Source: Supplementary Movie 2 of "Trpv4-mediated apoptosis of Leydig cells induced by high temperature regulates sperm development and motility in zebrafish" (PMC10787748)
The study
The authors keep adult male zebrafish in water at 29 °C (within the normal range) or 34 °C, and examine the testis, the sperm and the offspring. They compare normal fish with mutants lacking Trpv4, a temperature-sensitive ion channel.

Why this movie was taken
It is one of four sperm recordings (two genotypes, two temperatures). This one is the normal genotype (Trpv4 +/+) at 34 °C; in the experiment the males were held at 34 °C for 1 day. Testis sperm diluted in serum were activated with breeding water just before filming by phase contrast, 10x objective. Recordings were made for 3 s at 300 frames per second; how the movie's frames map onto this is not stated. It is a single panel with no clock or scale bar. Colours are a computed motility heat map, not a stain: red is high motility, light blue is low. The purple is not explained in the paper.

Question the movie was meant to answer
How do sperm from a normal male kept at 34 °C move: how many move, how fast, and along what paths?

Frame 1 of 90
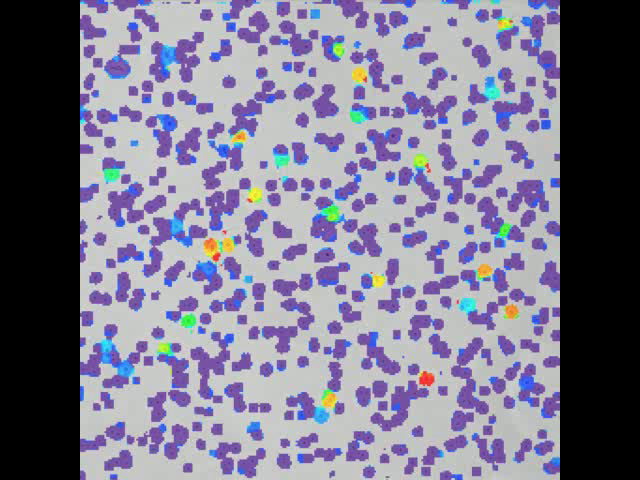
These are sperm from the testis of a normal male kept at 34 °C for a day, just after breeding water was added. Each zebrafish sperm has a compact head, a small mitochondrial midpiece and one flagellum, which bends when dynein motors burn ATP to slide its microtubules. In fish generally, sperm stay quiescent in the isotonic fluid of the male tract; fresh water lowers osmolality, and the ensuing ion fluxes, including calcium, start the flagellum. Swimming is brief, because ATP runs down and cells swell. Trpv4 responds to warmth and, in other cells, to osmotic change, so it could act on activation or earlier, during sperm formation. This recording tests how many sperm swim, how fast and how straight, for comparison with 29 °C and the mutant.

Activation already looks very uneven: among hundreds of heads, only a few dozen carry a clear motility score, and fewer score high. These are scattered singly among neighbours bearing the unexplained marking, probably sperm that are not progressing, so local water exposure alone seems an unlikely cause. The non-swimmers could be unactivated, immature, exhausted, damaged or stuck. One frame cannot show paths, nor can this movie alone blame heat.

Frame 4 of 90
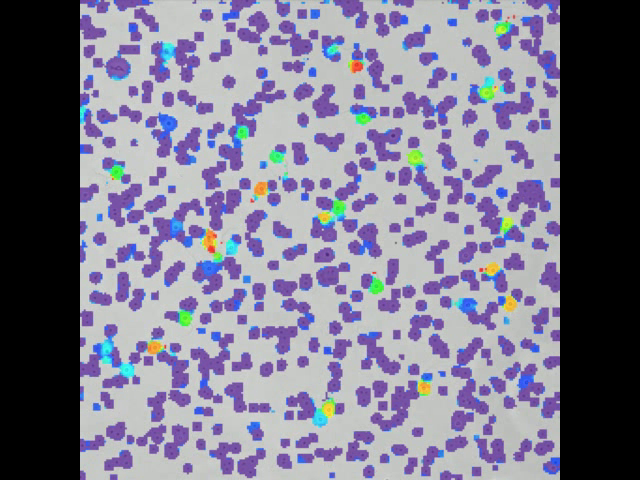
A small subset of sperm is now clearly propelling itself, each pushed by its own flagellum. The marked swimmers advance by roughly the width of their marking or less, in different directions, and two that overlapped at mid-field part in opposite directions. Most neighbours hold their places, which argues against drift or flow and supports the earlier guess that they are not progressing. Small high-scoring spots lie behind several advancing heads, probably where the heat map catches the trailing flagellum, whose tail sweeps faster than the head.

Low-scoring sperm barely shift; some may be beating weakly or be stuck to the glass, though others could simply be jostled. Individual scores rise and fall, and one swimmer in a close pair drops sharply. Such swings probably reflect phases of the beat, turning or contact, and are too brief to show ATP exhaustion. Path shape cannot be judged yet, and repeated frames prevent a reliable speed.

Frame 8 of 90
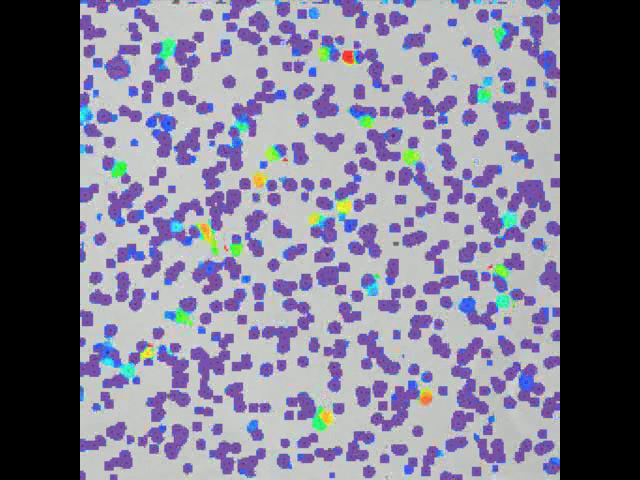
The activated sperm keep swimming, so the flagella are delivering sustained thrust and not single twitches, and most are already steering round a curve. A typical heading has swung by about 30° since the start, and the tightest by about 70°. Each cell mostly keeps its own sense of turn, as expected if its flagellum bends further to one side than the other, although the paths are still short. The mid-field pair separates further, and almost all the neighbours stay put. Progress is uneven: the fastest cells cover about twice the distance of the slower ones, probably because individual sperm differ in beat strength, or in drag from the glass or neighbours.

The swimmer in that pair that had dropped in score now scores high again, and another dips and recovers while still advancing. This supports momentary beat changes over energy exhaustion. High-scoring marks still trail several heads, as expected for a tail pushing from behind. No resting sperm clearly starts swimming, so further activation looks limited here.

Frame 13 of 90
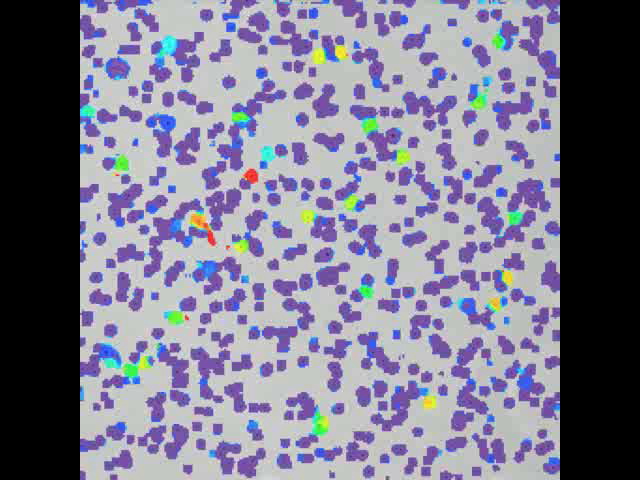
The active sperm are still swimming under their own power, and their paths are bending into arcs: a typical heading has now turned by about 50° since the start. Most turn counterclockwise as viewed, but several turn clockwise, so a swirl in the fluid cannot be carrying them all. Each probably steers by its own asymmetric beat. None has clearly stopped or started, so the divide between progressing and non-progressing cells holds. The mid-field pair keeps separating, one of its members being among the few that run nearly straight, while two swimmers near the lower left margin close on each other.

One sperm just above the mid-field pair loses score and then climbs to the top of the scale as it moves on. Lasting ATP depletion fits poorly with such recovery. Its neighbour falls to a low score and creeps forward, with no recovery yet.

Left of mid-field, a swimmer's highest score extends along a streak behind its head, in line with its travel. This strengthens the view that trailing marks report the sweeping flagellum, although the beat itself is not resolved.

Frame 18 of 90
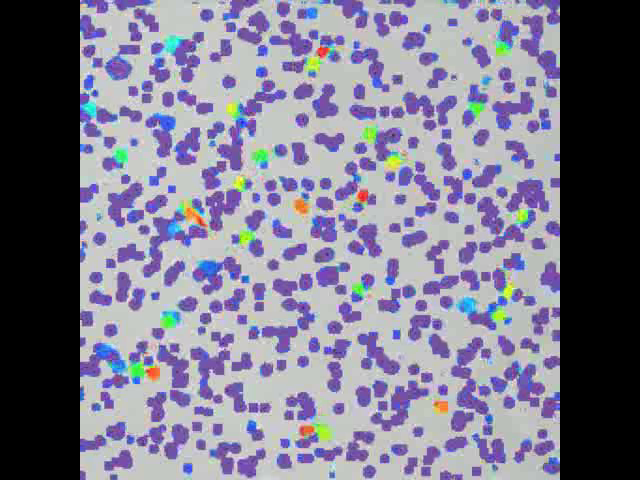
The swimming sperm keep their drive and go on turning: a typical heading has now swung through about a quarter circle, steadily and in one sense per cell. In zebrafish sperm, raising flagellar calcium makes the beat more asymmetric and tightens the path (PMC4749565), so a calcium-biased beat is a possible cause here, though nothing in the movie reports calcium. Near the bottom margin, two overlapping swimmers come apart into separate cells. In the lower left, the sperm in front rounds its arc until it travels the same way as its neighbour, one ahead of the other. Near the top, one sperm closes on its neighbour along much the same arc. These look like chance crossings of curved paths.

That approaching sperm drops to a low score, then reaches the top of the scale. One member of the mid-field pair also dips and rebounds as the two keep separating. The creeping neighbour noted last time partly recovers too, which weakens exhaustion as the reason for its slowing. Only a small minority of the sperm progress, and no resting cell clearly joins them, so the active fraction looks stable.

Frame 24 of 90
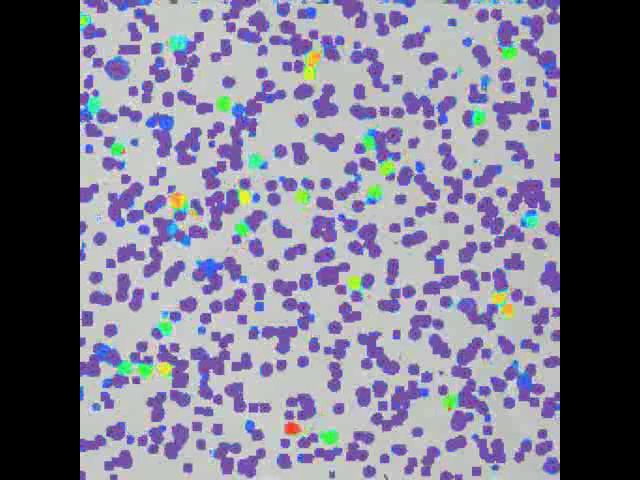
Flagellar drive persists through the tightest encounters so far, and these encounters arise because curving paths cross. Near the right margin, one sperm turning clockwise and one turning counterclockwise on a tighter circle meet and end up almost side by side, both still scoring high, so close passage does not stall them. The pair near the bottom keeps parting, and the higher-scoring member covers about twice the distance of the other, consistent with stronger thrust or less drag. Near the top, two sperm follow the same arc, the rear one closing in; the different headings and turning senses elsewhere still favour chance over cooperation.

The active fraction is less fixed than I suggested. In the lower left, a third swimmer emerges from a low-scoring patch and falls in behind the two already in line; it may have sped up, freed itself or simply been masked by overlap. Beside the right-hand encounter, a weakly moving sperm loses nearly all its score without moving away. It may have stopped or only paused, and exhaustion cannot yet be inferred.

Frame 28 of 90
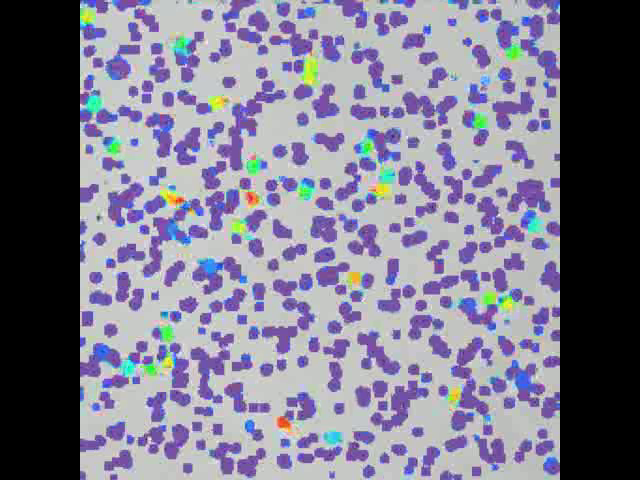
The swimmers keep up their thrust while circling, and the tightest has now closed a complete turn. It is the counterclockwise member of the right-hand pair, which has come round a circle hardly wider than its own marking; most others are past a third of a turn. In the lower left, the leader of the three in line goes on round its arc and so leaves the line, while the two behind continue on an almost straight heading. An asymmetric beat explains such steady turning better than deflection off resting cells, because sperm in open spaces turn too. The split also supports chance alignment over cooperation.

The right-hand pair drifts apart a little, both still motile, so their close passage was not a lasting attachment. Near the top, the rear sperm catches the one ahead until their markings merge, and two swimmers right of centre converge.

The weakly moving sperm beside the right-hand pair regains some score without travelling, so its earlier loss was more likely a pause or weak, fluctuating beating than a permanent stop. In the upper left, two low-scoring patches fade in place. Weak motility probably hovers near the detection limit, making the motile fraction depend partly on the cutoff.

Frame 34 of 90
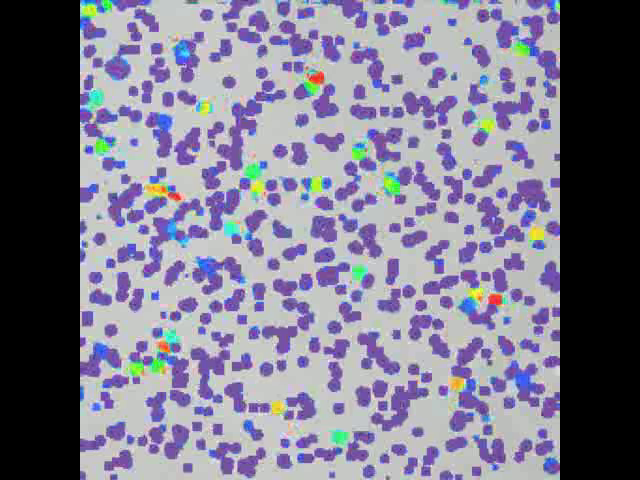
The active flagella still drive steady swimming, and many sperm have now turned through nearly half a circle. The leader that left the lower left line is almost back on its first heading, moving across the followers' course at a rising score, so turning has not cost it activity. It closes on another circling swimmer coming the other way.

The right-hand pair stops parting for the moment: the two travel the same way at a nearly constant gap. One turns clockwise and the other counterclockwise, so their paths simply run alongside each other here, and neither attachment nor cooperation is needed. Near the top, the merged pair resolves into two markings and one score peaks while that cell gains little ground, possibly obstructed by its neighbour. The converging pair right of centre now overlaps.

In the upper left, one resting clump gains a low score without moving, consistent with weak beating or jostling near the detection limit rather than new progressive swimming.

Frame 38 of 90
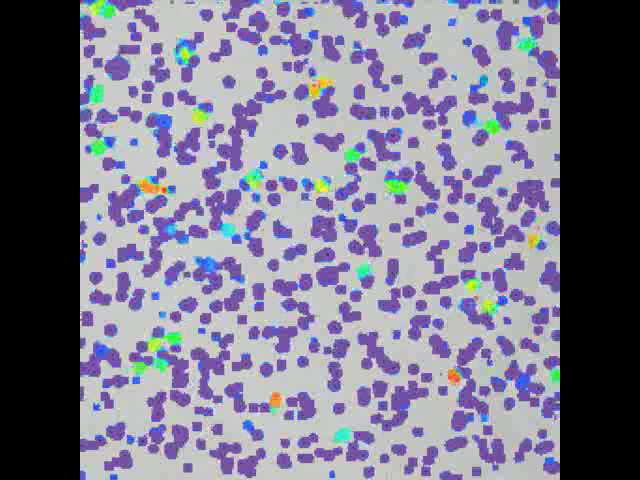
Flagellar thrust continues, and circling explains why close encounters keep ending in separation. In the lower left, the leader passes the oncoming sperm and completes a full counterclockwise circle, back near where it started; its score falls as the other's rises, but both keep swimming. The two that had followed it hold their shared, nearly straight heading. A typical swimmer has now come round about half a circle.

The right-hand pair diverges as the clockwise member curves away, as independent circling predicts. The weak sperm beside them loses most of its score in place again, fitting weak, intermittent beating.

In the upper left, a low-scoring sperm gains a middling score, and a high-scoring spot flickers briefly beside it, probably its flagellum. This cell is not fixed: it has crept more than one marking width along a curved path since the start, so it is a slow swimmer, perhaps dragging on glass or neighbours, and not a tethered cell. Another swimmer appears at the right margin, probably entering the field rather than newly activating.

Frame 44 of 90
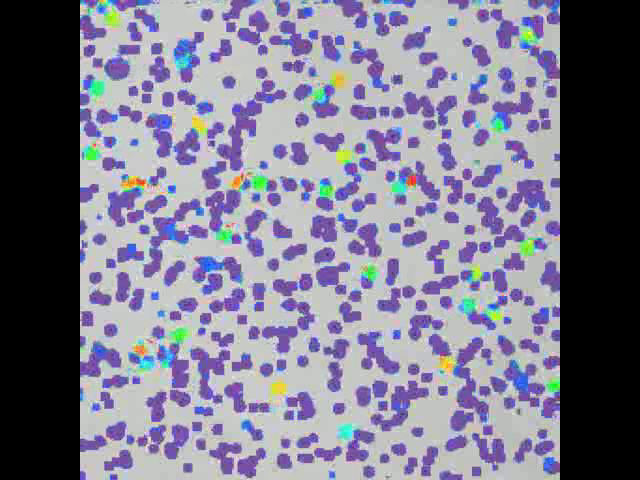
Sperm that had overlapped are swimming clear of each other, so crowding slows progress only briefly and flagellar thrust outlasts the encounter. The pair near the top opens a gap as one cell advances and the other's score falls. The overlapping pair right of centre also separates, one member rising to the top of the scale. Left of mid-field, one marking resolves into a high-scoring and a middling swimmer, apparently two circling sperm whose paths cross; a count from one frame would miss one of them.

In the lower left, the sperm that surges to the top score is the former leader. Having come round its circle, it now runs back past its two followers on the opposite heading. The followers drop to low scores but keep creeping along their old course. Crowding or altered drag probably contributes, although beat fluctuation is possible.

The weak sperm on the right regains some score in place. The slow swimmer in the upper left fades but still creeps along its curve, so its lower score is not arrest. Most cells still do not progress.

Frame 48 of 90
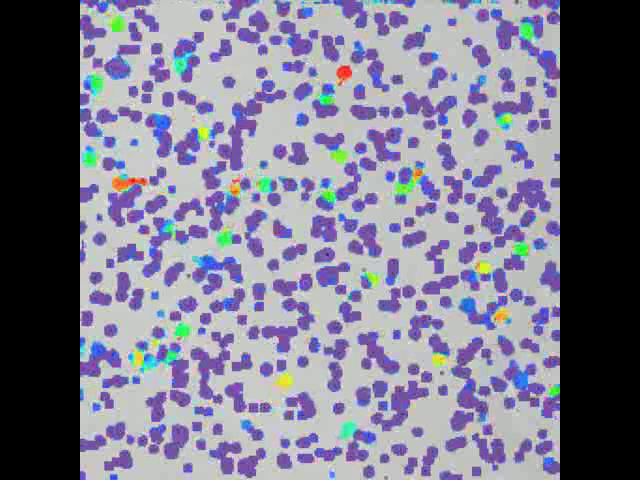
The best-exposed sperm shows how circling is produced. Left of mid-field, one of the two sperm that had just crossed bends from a slanting course onto a steeper one, and the high-scoring trace of its tail swings round to stay behind the head. This continues a counterclockwise turn it has held since the start, now well into its second lap. Such a persistent curve points to a steadily asymmetric beat; deflection by resting cells would turn it only locally. Nearby, a faster swimmer draws its tail out as a straight high-scoring streak while advancing directly ahead of it on one of the few nearly straight paths, the clearest sign so far of thrust from behind.

The pair near the top splits onto clearly different headings, and the upper cell reaches the top score as it rounds its own loop. In the lower left, one slowed follower regains a middling score as it creeps forward, favouring temporary drag over exhaustion. A low-scoring sperm left of mid-field strengthens without travelling, consistent with a restrained, beating cell.

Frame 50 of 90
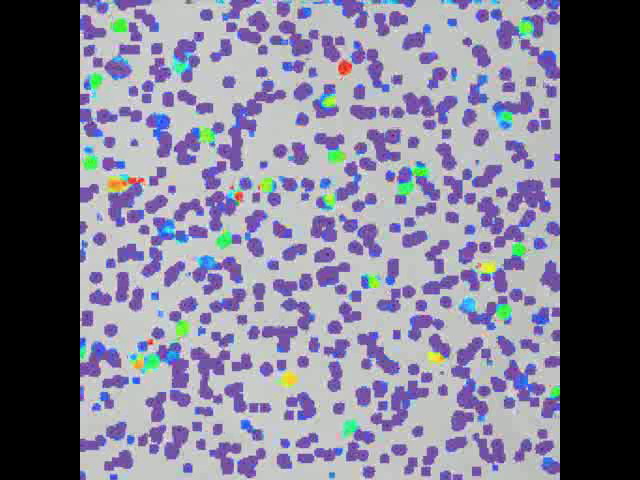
The motile sperm go on swimming, and the interval holds only one small step of movement. Right of mid-field, two swimmers with a clear gap between them now approach nearly head-on, each with small high-scoring specks on the side away from the other. That is where a pushing flagellum should lie, so the specks agree with the direction of travel in two opposed cells at once.

The sperm that curved left of mid-field advances along its steeper course and reaches the top score, so turning did not cost it thrust. The upper member of the pair right of centre drops from a high to a middling score and barely advances. It sits among resting cells, so drag or a weaker beat could explain this, and the change is too brief to show exhaustion.

The weak sperm toward the right margin strengthens in place while another below it fades, again fitting intermittent or restrained beating. Most cells remain still, and no resting cell clearly starts swimming.

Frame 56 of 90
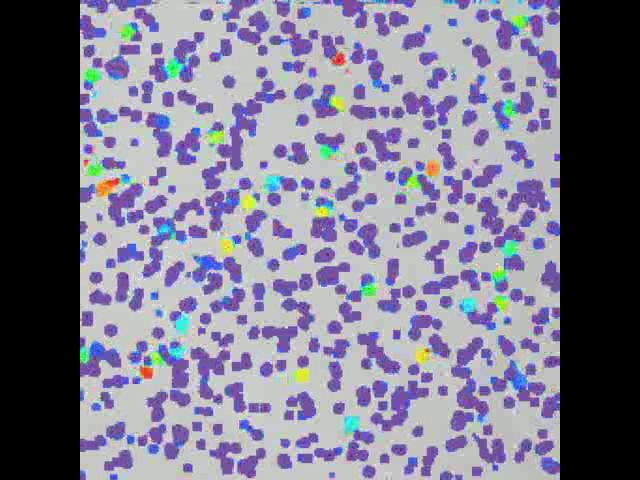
Brief losses of drive are reversing while the sperm continue swimming, so the active cells still have energy for propulsion. About half a dozen have now closed at least one full circle. Near the top, the upper sperm of the diverging pair falls to a low-to-middling score, then returns to the top score as it goes on round its loop. Right of centre, the swimmer that had slowed among resting cells dips once more, then advances at a high score with its partner behind on a similar heading. A fluctuating beat or temporary drag fits better than ATP exhaustion.

Toward the right margin, the two cells that seemed set to meet head-on instead begin to pass, as one curves away toward a third swimmer coming the other way; all three are circling, so their paths cross repeatedly. In the lower left, the former leader clears the followers at the top score, already curving into another lap, while they creep but partly recover. Another swimmer just beyond them loses score and slows; whether this lasts is unclear. Most sperm still do not progress, and none clearly joins the swimmers.

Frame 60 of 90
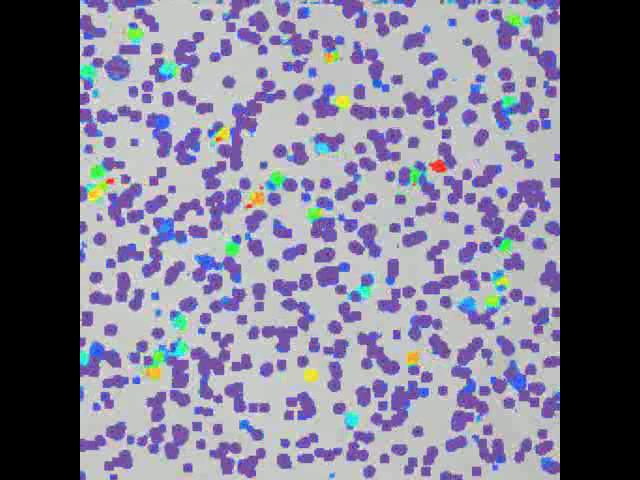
Several swimmers show propulsion from the rear at once: head and tail signals line up with travel, as expected if bends pass from the head to the flagellar tip. At the left margin, one sperm advances while its top-scoring tail mark stays behind, as a neighbour passes on the opposite heading. Two others left of mid-field develop similar marks behind their heads; one follows another swimmer up the same slanting path, and both gain score. These marks probably catch tail sweeps intermittently, since the same cells lacked them moments before.

Drive remains uneven. The lower sperm of the pair near the top dips and recovers while advancing, but a swimmer below them falls to a low score. In the lower left, the former leader drops from its top score as it rounds the lower part of its circle and heads back toward the followers. It stops gaining distance from them because it is turning, not because it has clearly weakened. A low-scoring cell left of mid-field fades in place, consistent with weak or restrained beating, and most sperm still do not progress.

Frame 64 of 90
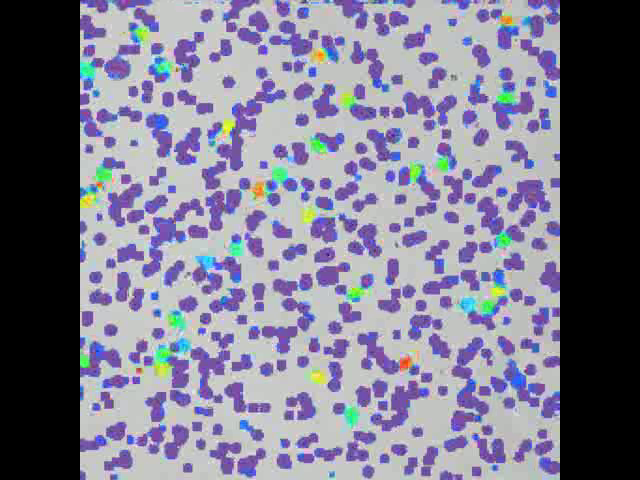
Propulsion is recovering in sperm that had weakened, so these cells still have the energy to swim. The swimmer below the diverging pair near the top, low-scoring last time, regains a middling score and moves ahead. Another, alone in the lower right, dips and then climbs near the top of the scale while steadily advancing. The high-scoring sperm right of centre falls to a middling score but still creeps forward. Shifts in beat or drag remain likelier than ATP exhaustion.

At the left margin, the small high-scoring mark moves along behind its sperm as the cell heads out of the field, supporting a trailing flagellum over a separate object. Left of mid-field, the follower closes slightly on the sperm ahead, whose score falls, so their shared course probably reflects chance alignment and unequal speed. A low-scoring patch nearby fades in place while another strengthens, again suggesting weak or restrained beating. Most sperm still do not progress.

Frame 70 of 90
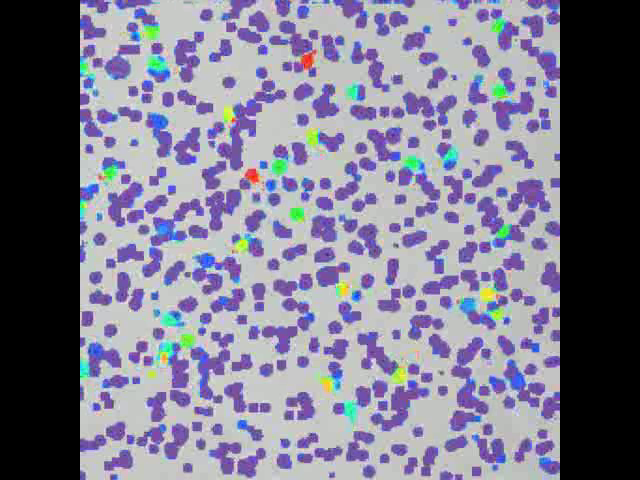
The flagella still provide steady propulsion, and about a dozen sperm have now closed at least one full circle without a general slowing. Just below mid-field, a clockwise circler climbs to the top score and falls back, yet travels at a fairly even pace. The lone lower-right swimmer also dips, peaks and dips again while continuing round its wide loop. The score may partly sample the sweeping tail, so brief swings need not mean changes in propulsion or fuel.

Toward the right margin, two swimmers turning in opposite senses overlap in a tight encounter, much as they did earlier, and come out on opposite headings, both still scoring high; their weak neighbour fades and recovers in place. Left of mid-field, a fast sperm reaches the top score and covers about twice the distance of the one alongside, consistent with independent beating. In the lower left, the sperm that flares to the top score and dims again is the former leader, swinging up beside the slow followers on another lap. Most sperm remain non-progressive, with no clear recruitment.

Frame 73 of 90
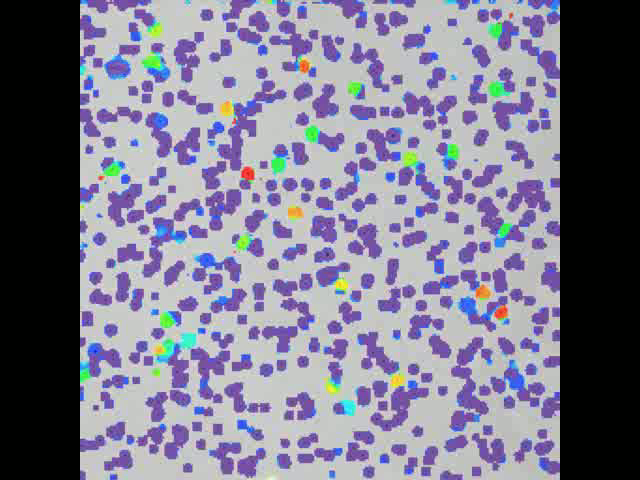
Flagellar propulsion continues over what amounts to one short step of travel. Left of mid-field, three sperm on different headings each advance with small high-scoring marks on the side away from their travel. Finding this again in cells swimming in different directions favours trailing tails over fixed debris.

The two swimmers leaving their encounter toward the right margin keep separating along their opposite circles, and both rise to high scores, so close passage left no lasting loss of activity. Near mid-field, another sperm jumps from a middling to a high score within this step; its small advance is no smaller than that of other swimmers, so it does not show that score and thrust differ.

In the lower left, one slow follower falls to a low score and hardly moves, while a sperm beside it gains score. One step is too short to tell slowing from its usual creeping pace. A large rounded body or clump in the upper left gains a low score at its rim without travelling, probably from jostling or attached tails. No resting sperm clearly joins the swimmers.

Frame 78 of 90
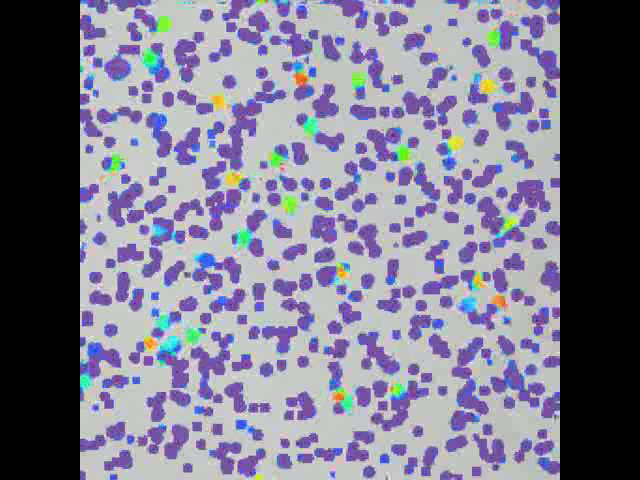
The flagella still push their cells steadily round their circles, with the fastest sperm covering two to three times the distance of the slower ones. Left of mid-field, the fast sperm keeps turning while its score falls from the top of the scale and partly recovers. The swimmer just above mid-field flips repeatedly between middling and high scores as it advances. Both again argue that brief score swings are poor evidence of failing thrust or fuel.

Toward the right margin, the separating pair now travels the same way with an almost unchanged gap, as happened earlier, because their neighbouring circles have opposite senses and line up only briefly. Their weak neighbour gains score in place. In the lower left, the looping sperm emerges from overlap with a slow follower at a high score and pulls clear, while another follower regains a middling score. Near the bottom, two swimmers converge until they touch; they are the pair that came apart early on, brought back together by curving in opposite senses. The large rounded body loses its rim score, supporting passing jostling there. Most sperm remain non-progressive.

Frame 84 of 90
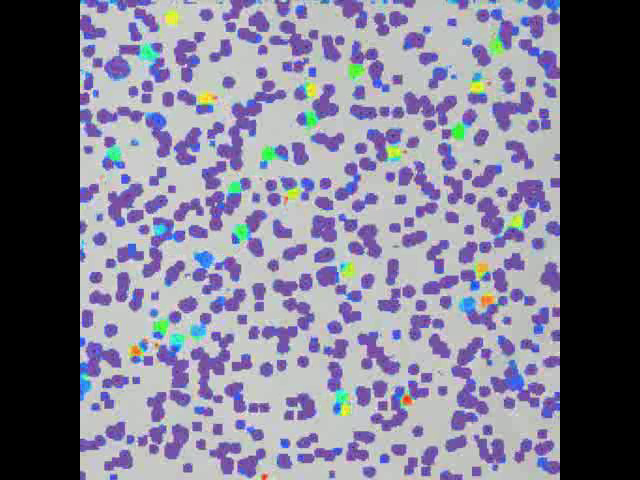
Flagellar propulsion continues without a general loss of pace. Left of mid-field, swimmers heading left and upward advance with small high-scoring marks on the side away from travel, again consistent with trailing tails. One sperm there peaks in score and falls back while keeping a similar course, supporting the view that brief peaks partly sample the tail sweep.

Near the top, two sperm turning in opposite senses close head-on, their gap shrinking by about a third; both still travel, but contact has not yet occurred. The pair that touched near the bottom overlaps, then starts to resolve into two, although the merger hides which cell is which.

Toward the right margin, the shared heading did not last: the clockwise sperm goes up while the counterclockwise one curves toward their weak neighbour, as their separate circles dictate. In the lower left, the fast sperm pulls farther clear on its next lap, while a follower's score falls as it still advances. Most sperm remain non-progressive, with no clear recruitment.

